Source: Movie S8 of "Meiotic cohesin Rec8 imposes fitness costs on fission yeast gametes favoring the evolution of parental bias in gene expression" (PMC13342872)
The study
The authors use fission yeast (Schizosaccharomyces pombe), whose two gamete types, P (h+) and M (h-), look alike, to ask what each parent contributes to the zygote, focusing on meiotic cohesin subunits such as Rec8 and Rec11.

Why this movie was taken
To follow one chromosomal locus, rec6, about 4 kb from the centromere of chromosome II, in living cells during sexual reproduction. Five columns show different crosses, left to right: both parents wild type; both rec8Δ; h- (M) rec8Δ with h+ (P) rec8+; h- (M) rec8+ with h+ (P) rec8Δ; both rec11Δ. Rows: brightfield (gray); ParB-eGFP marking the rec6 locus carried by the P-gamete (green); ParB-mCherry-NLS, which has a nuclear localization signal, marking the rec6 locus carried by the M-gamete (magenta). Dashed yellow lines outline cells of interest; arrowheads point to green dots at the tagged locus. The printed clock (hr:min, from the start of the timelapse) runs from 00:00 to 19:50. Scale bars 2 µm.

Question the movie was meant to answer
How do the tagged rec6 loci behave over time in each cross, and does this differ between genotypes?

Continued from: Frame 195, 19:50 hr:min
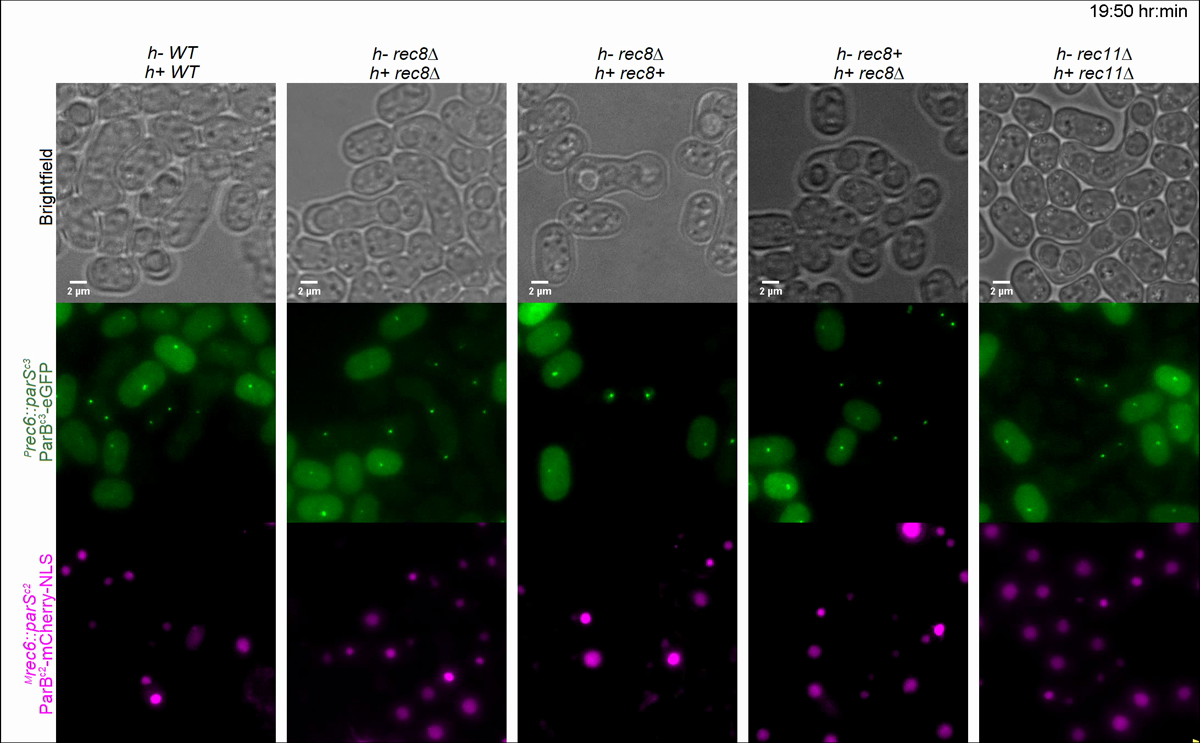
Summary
Starved P and M gametes fuse, join their nuclei and carry the diploid nucleus through two meiotic divisions. Cohesin decides when sister centromeres, reported here by rec6, may part. Early on, some P and M cells finished mitosis; a wild-type pair fused by 03:10, four crosses had zygotes by 06:30, and rec11Δ followed by 09:10. The M nucleus stretched in zygotes, consistent with karyogamy and horsetail movement, then rounded up before division. Brief dispersal of mCherry-NLS marks meiosis II.

Wild-type P sisters entered one nucleus in meiosis I and parted within that half in meiosis II (09:40 and 10:30; 18:10 and 19:10). The h- rec8Δ × h+ rec8+ zygote did the same (10:10 and 10:50), as did both rec11Δ zygotes (12:20 and 13:00; 14:50 and 15:40). Double rec8Δ sisters went to opposite nuclei in meiosis I (11:20, 14:30, 18:30). In h- rec8+ × h+ rec8Δ, one zygote divided equationally (08:50) and its neighbour reductionally (10:20 and 11:10). Spores followed in several zygotes.

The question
The movie largely answers this for the P-derived locus. P sisters segregate reductionally in two wild-type, two rec11Δ and one h- rec8Δ × h+ rec8+ zygotes, and equationally in all three outlined double rec8Δ zygotes. Rec8 from the P parent alone was enough in the single zygote shown, whereas Rec8 from the M parent alone gave mixed outcomes. This suggests that the P contribution matters more, and the study's companion histone movie, where rec8Δ M × rec8+ P zygotes form four chromatin masses like wild type, agrees. The numbers here are too small to establish rates. M-derived loci are rarely resolvable, so homolog behaviour, including in rec11Δ, is not shown.

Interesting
First, P sisters briefly resolved before meiosis I and closed again in rec8Δ, rec11Δ and both reciprocal crosses (08:00, 09:00, 09:30, 10:30), whereas in the two outlined wild-type zygotes I saw a doublet only after meiosis I (09:50, 18:10). Centromere-proximal cohesion may loosen in prophase without preventing sisters from travelling together, since rec11Δ stays reductional. I am confident of the doublets but less so of the contrast, since rotation in depth could hide a dot. Z-stacks of many prophase zygotes would test this.

Second, mCherry regathers unevenly after meiosis II, with the brightest spot lacking a P locus in wild type and h- rec8Δ × h+ rec8+ (14:50). Products may differ in reporter gene inheritance, nuclear import or chromosome content. The unevenness is clear, but focus and saturation contribute. Z-stacks with DNA and nuclear-envelope markers, plus spore genotyping, would separate these.

Third, zygote ParB-eGFP becomes much dimmer than in unmated P cells (10:50), perhaps more than mixing alone predicts. The reporter may be turned over or less expressed after fusion. I am only moderately sure, because some P partners started faint. Integrated fluorescence before and after fusion, with a photoconvertible ParB, would test it.

